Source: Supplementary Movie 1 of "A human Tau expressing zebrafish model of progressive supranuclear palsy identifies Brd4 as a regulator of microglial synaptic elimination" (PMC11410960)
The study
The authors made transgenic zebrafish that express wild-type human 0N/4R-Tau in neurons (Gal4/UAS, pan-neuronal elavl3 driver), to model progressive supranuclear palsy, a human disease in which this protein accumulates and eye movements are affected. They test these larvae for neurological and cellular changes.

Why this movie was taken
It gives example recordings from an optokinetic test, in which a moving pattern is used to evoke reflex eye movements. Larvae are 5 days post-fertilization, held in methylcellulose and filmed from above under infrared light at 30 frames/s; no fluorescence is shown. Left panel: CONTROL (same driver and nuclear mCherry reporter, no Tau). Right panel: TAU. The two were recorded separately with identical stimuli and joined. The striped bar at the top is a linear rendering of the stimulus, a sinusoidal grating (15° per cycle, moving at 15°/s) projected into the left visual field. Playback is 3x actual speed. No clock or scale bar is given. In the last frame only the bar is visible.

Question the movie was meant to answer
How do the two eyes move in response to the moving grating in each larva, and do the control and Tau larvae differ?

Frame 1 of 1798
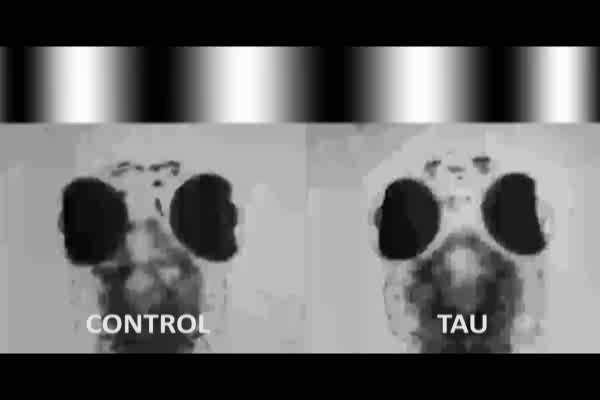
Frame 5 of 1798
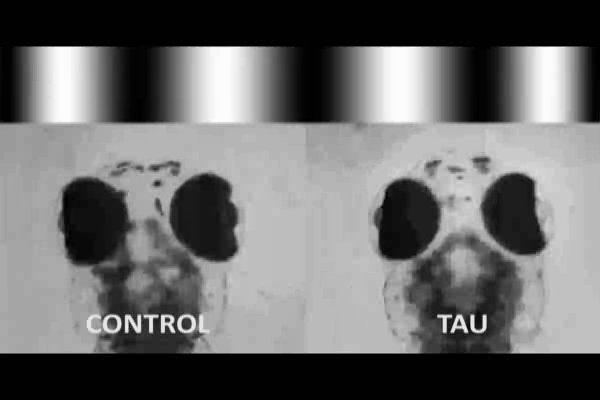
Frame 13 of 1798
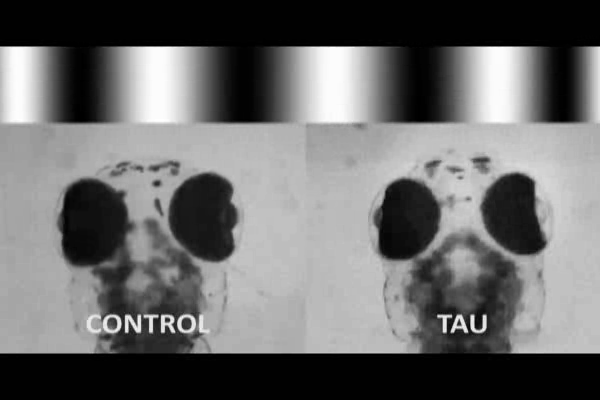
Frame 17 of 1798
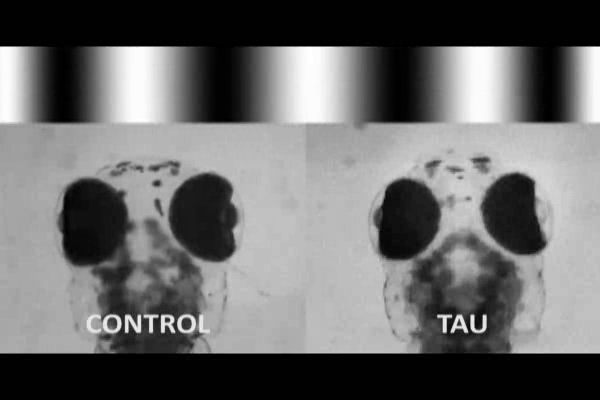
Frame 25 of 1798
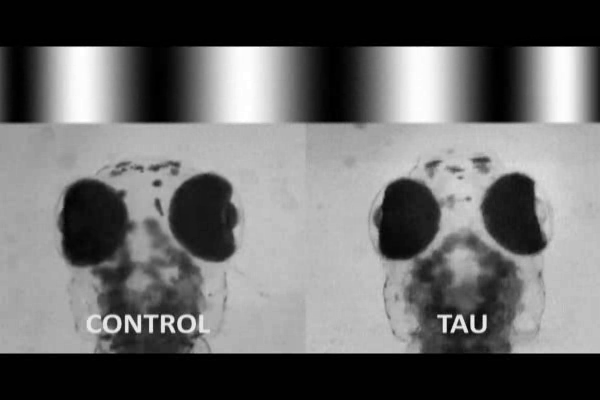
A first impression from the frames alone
The Tau larva makes no saccade of any kind, neither resetting nor spontaneous, while slow following survives. Seen in frames: in the notes' tracking, the Tau larva's largest change over any three frames is about 1°, against roughly forty resets of about 5–18° in the control. The Tau eyes still reverse drift with the grating. Established knowledge: larval zebrafish commonly make spontaneous saccades as well as optokinetic quick phases, both using hindbrain burst circuits. If the file plays at 30 frames/s, the recording covers about 3 min of real time. Inference: weak slow phases that never reach a trigger angle could explain missing resets, but they explain missing spontaneous saccades less well. A primary failure of saccade generation is therefore somewhat more likely than a trigger failure. It would parallel saccadic gaze palsy, though one larva cannot show this.

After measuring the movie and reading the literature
Tau larva makes no fast eye movements
In a three-minute eye-movement test, one Tau fish larva made no detectable fast eye movement while one control made about 44, a loss the paper already reports for about half of its Tau larvae; why the movements are missing was not tested.

The mechanism proposed by the first reader could not be tested. It needs recordings without moving stripes, fast filming and neural imaging. The one partial test available was inconclusive.

A larval zebrafish watching moving stripes normally follows them slowly and then flicks its eyes back. The single control larva does this: about 44 resets of roughly 6-19° in its stimulated left eye. The single Tau larva makes none of 2° or more in about three minutes. Its eyes never change by more than 1.4° between kept frames. Added artificial steps were recovered 94% of the time at 2° and always at 3°, but seldom at 1°. At a lower segmentation threshold some apparent steps of 1-2.3° appear; they vanish at the other two thresholds and I treat them as edge noise. The panel is not frozen, and the head is steady.

'Slow following survives' needs qualification. The Tau left eye turns with the stimulus in 10 of 10 alternating segments, but gain is only about 0.05 and fades; the unstimulated eye barely moves.

Does the eye reach an angle that should trigger a reset? In the last minute the Tau left eye stays for about 51 s beyond the control's most extreme reset position in absolute angle. Measured from each eye's own starting position, however, it falls short: median -18.6° against -21.5° for the control's resets. In the other direction it never comes close. Weak following therefore remains a live cause. Wild-type larvae in darkness make spontaneous saccades at a median of 11.4 s, so three silent minutes are unusual, but those fish were older and unstimulated.

A selective burst-generator defect is not established. Slow gain falls too (Fig. 6e), and anaesthetised larvae recover eye range before saccades, so general neural depression gives the same split. I favour broad optokinetic weakening that includes saccade initiation (about 50%) over weak slow phases alone (25%) and selective generator failure (15%).

The finding is in the source paper. The text reports complete absence of saccades in over half of Tau larvae and likens it to PSP. Fig. 6b plots a reset-free Tau trace, and Fig. 6g gives 12/23 Tau against 0/24 controls, so 11/23 Tau larvae did make saccades. Figs S27f and S39f repeat it, with a few saccade-free controls. In patients, lost quick phases with slow deviation is the classic sign of saccadic gaze palsy. Nothing in the observation is new; the cause is open.

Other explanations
1. Weak slow phases that never trigger quick phases: about 25%. For: gain about 0.05; relative to its own start, the Tau eye does not pass the control's reset excursion; never near it in nasotemporal motion. Against: absolute angle exceeds the control's extreme for about 51 s; does not explain absent spontaneous saccades, though these were not tested without stimulus.

2. Selective primary failure of hindbrain saccade generation (the first reader's choice): about 15%. For: no spontaneous or resetting saccade; resembles saccadic gaze palsy, with lost quick phases and slow tonic deviation. Against: slow gain is also greatly reduced, about 0.41 to 0.05 in the cohort for temporonasal motion (read off Fig. 6e), so the deficit is not selective; position test inconclusive.

3. Poor vision, eye-muscle weakness, restraint or a moribund larva: about 8%. For: Tau larvae are hypokinetic. Against: the left eye follows 10 of 10 segments and moves through 25°; the head is stable. Not excluded.

4. Normal variation: about 2%. Saccade-free controls were 0/24 (Fig. 6g), about 1/41 (S27f) and about 5/34 (S39f; last two read off bars), so roughly 6/99.

5. Tracking or encoding artefact: under 1%. The control in the same file and injected steps are positive controls; steps below 2° remain uncertain and depend on threshold.

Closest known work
Nearest: PMC11410960 (opened; the source). Same assay and same absence of saccades, with cohort counts. Left as new: nothing in the observation; only the untested trigger-versus-generator question, on which this movie is inconclusive.

PMC5572401 (opened): human saccadic gaze palsy including PSP; optokinetic quick phases lost, with slow tonic deviation along the stimulus. Same pattern, in patients.

PMC8996001 (opened): larval zebrafish under tricaine or cooling; range and saccades recover at different times. Same dissociation, different and reversible cause.

PMC8260785 (opened): normal spontaneous saccade timing and hindbrain burst and ramp neurons; ablation delays saccades. No Tau; darkness; 7-8 dpf.

PMC8209155 (opened): zebrafish hindbrain saccade network; cites Schoonheim 2010 for saccades elicited near rhombomere 5 (not found in a check, not opened).

PMC7618497 (opened): repertoire of larval saccades, including optokinetic fast phases.

PMC6910917 (opened): wild-type 5 dpf larvae under sustained stimulation; slow-phase velocity decays.

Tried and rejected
- My earlier claim that the Tau eye passes the trigger angle: narrowed. True in absolute angle at three thresholds, false relative to start, mid-range or mean.
- Frozen or duplicated Tau panel: rejected.
- Tracker insensitivity: rejected for 2° or more. Steps of 1-2.3° seen at threshold 40 only are treated as edge noise; smaller saccades are untested.
- Head movement: rejected for Tau; patches never step over 0.35 px.
- Small joint steps in both Tau eyes: largest 0.3-0.7°, mixed signs.
- Tau eyes unlinked: not supported; 3-s changes correlate at 0.65 (control 0.67), though amplitudes differ greatly.
- Slow inward turn of both Tau eyes (right-minus-left angle 26 to 53°): the control's also rises (17 to 38°), so not pursued.
- Stimulus bar as clock: it steps 0.125 cycle per kept frame, not matching 1 cycle/s under the inferred clock. Reversals about 6 s apart match Fig. 6c, not the 10 s in the text.

